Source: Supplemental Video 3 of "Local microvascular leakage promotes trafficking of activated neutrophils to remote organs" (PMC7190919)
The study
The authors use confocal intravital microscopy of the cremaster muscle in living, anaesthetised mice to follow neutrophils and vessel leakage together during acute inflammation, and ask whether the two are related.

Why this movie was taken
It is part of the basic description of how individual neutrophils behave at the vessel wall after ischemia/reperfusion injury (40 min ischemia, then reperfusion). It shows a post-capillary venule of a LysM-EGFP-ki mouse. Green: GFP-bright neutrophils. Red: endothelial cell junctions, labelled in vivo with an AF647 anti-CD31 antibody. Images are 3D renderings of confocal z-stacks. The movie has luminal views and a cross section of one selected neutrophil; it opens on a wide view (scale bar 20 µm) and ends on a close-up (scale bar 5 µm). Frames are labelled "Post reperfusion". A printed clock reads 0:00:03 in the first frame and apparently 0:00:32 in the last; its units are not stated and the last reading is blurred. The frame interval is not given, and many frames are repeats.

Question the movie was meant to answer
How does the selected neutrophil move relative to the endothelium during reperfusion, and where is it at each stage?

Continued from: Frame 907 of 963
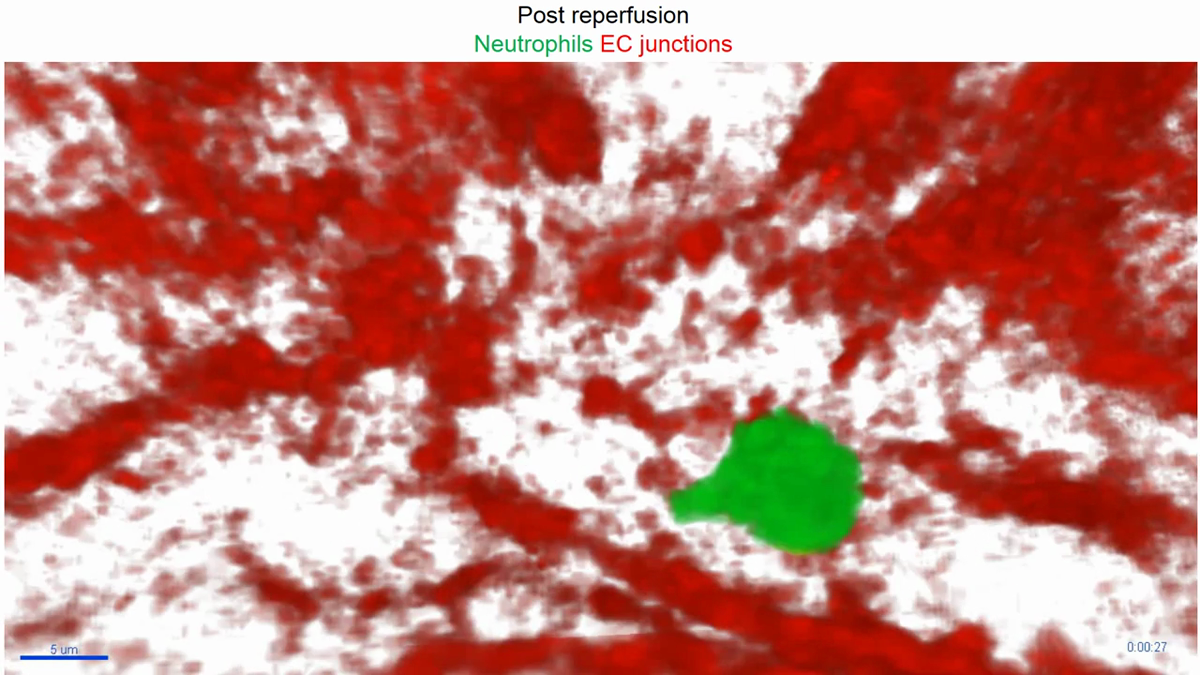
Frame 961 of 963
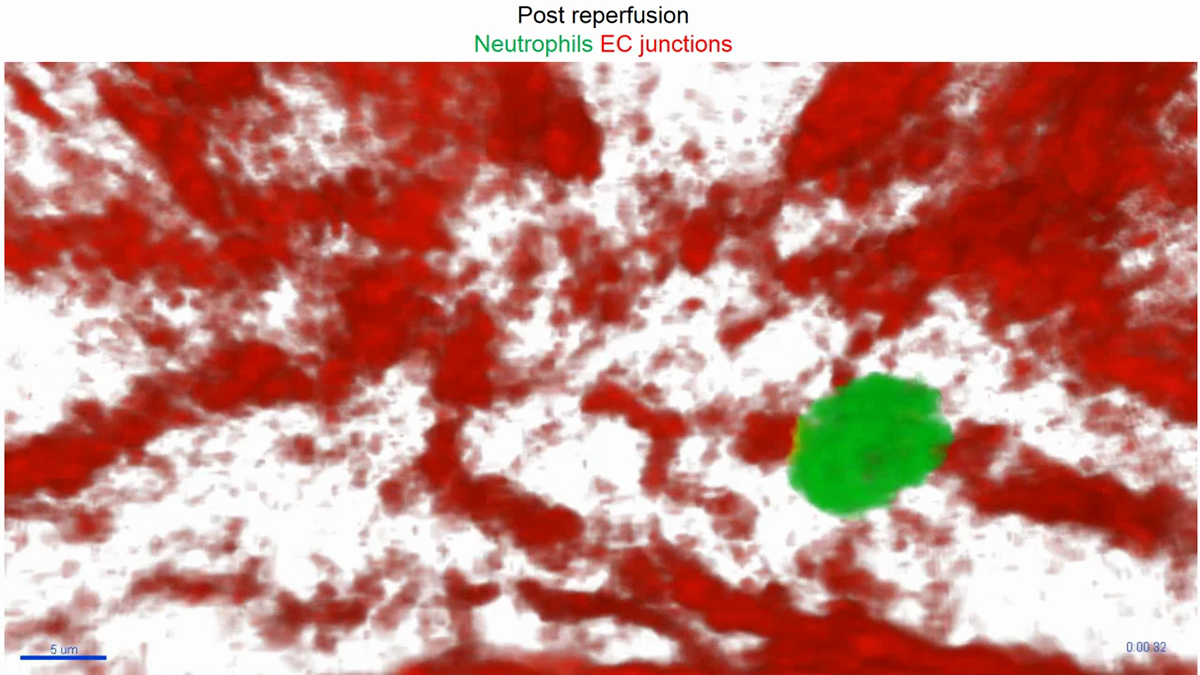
The neutrophil stays on the luminal side and edges about 5 µm farther from its old pore. It first draws in the process that faced that site, stays compact with changing corners, then stretches to about 12–13 µm with a rounded lobe again facing back. The body moves on, the lobe is pulled in, and by about 0:00:32 the cell is rounded, about 9 by 8 µm.

Because a process twice lay behind this net movement, the one at 0:00:27 was more likely a uropod than a new attempt to cross. Adhesion at the rear is probably released by actomyosin contraction as the cell crawls.

The cell now sits between two CD31-rich border segments, so it probably overlies another junction. GFP and CD31 mixed briefly at its trailing edge, leaving only a thin rim. That could be a shallow probe or optical overlap, but no covered front or pore appears. The vacated border remains largely continuous, consistent with lasting closure. The cell ends back in the lumen, although no edge-on view confirms this final position.

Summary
Reperfused venules recruit neutrophils by activating their endothelium; neutrophils adhere, then squeeze out, mostly between endothelial cells. Here, many neutrophils already crowd the venule at 0:00:03 (units unstated; probably minutes, since the clock advances one unit per image stack and companion movies took a stack about once a minute). The selected cell sits rounded over a CD31-rich junction, probably in the lumen. By 0:00:07 it is 15–16 µm long and appears to straddle the endothelium, its bare, rounded rear in the lumen and its CD31-overlaid front beneath, joined through a marked pore of 2–3 µm. At about 0:00:08 the dome flattens and most of the cell seems sub-endothelial, though one end stays bare. From 0:00:09 the luminal dome re-forms and the front withdraws, almost completely by 0:00:13. After brief small spurs, a second CD31-overlaid front extends at the same junction at 0:00:17 and is gone by 0:00:18. The cell moves off with a short tail, breaks free in a step of about 7 µm by 0:00:23, and the pore appears to close. It ends rounded near another junction at 0:00:32. Actin-driven protrusion and actomyosin retraction probably power these steps.

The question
The neutrophil goes out partway or just beneath the endothelium, returns, tries again, returns and moves away along the luminal wall; no escape into tissue is seen. The authors call this reverse transendothelial migration. Related work requires full breach for that term and calls a withdrawn protrusion aborted transmigration (PMC6303217), so the label rests on the 0:00:08 stage, while the second attempt looks aborted. The straddling stage (0:00:07) is best supported: CD31 covers the front but not the rear from the lumen (frame 397), and this relation largely swaps from the probable tissue side (frame 581). Frame 663 adds little, because nearer wall hides the front. The deepest stage, withdrawal and second attempt (by frame 797), departure (by frame 907) and final position (frame 961) rest on luminal views alone. Patchy CD31 and blurred depth leave the deepest point of passage uncertain.

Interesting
1. The neutrophil tries the same junction at least twice, with small spurs between. Its first passage may leave the contact loosened, or the cell may stay anchored there. I am fairly confident of the repeat, not the cause. Imaging fluorescent VE-cadherin with many neutrophils would show whether used junctions are re-entered more often than chance.

2. The front runs along the junction beneath the endothelium, and the continuous CD31 border above its tip parts as it arrives, yet no process is seen projecting into tissue. Pericytes or basement membrane may block it, or onward cues may be weak: in TNF-inflamed venules, blocking CXCL1 stopped sub-endothelial crawling on pericytes and over a quarter of sub-endothelial neutrophils returned to the blood (PMC6303217). The parting is fairly sure, the barrier or missing cue a guess. Labelling pericytes and laminin, with CXCL1 blocked or added, would test this.

3. After returning, the neutrophil stays near the wall and stops near a second junction, its process trailing. It may be crawling to a new exit, though flow could assist and the stop could be chance. Confidence is low to moderate. Longer tracking, with flow measured and Mac-1 blocked, would help.

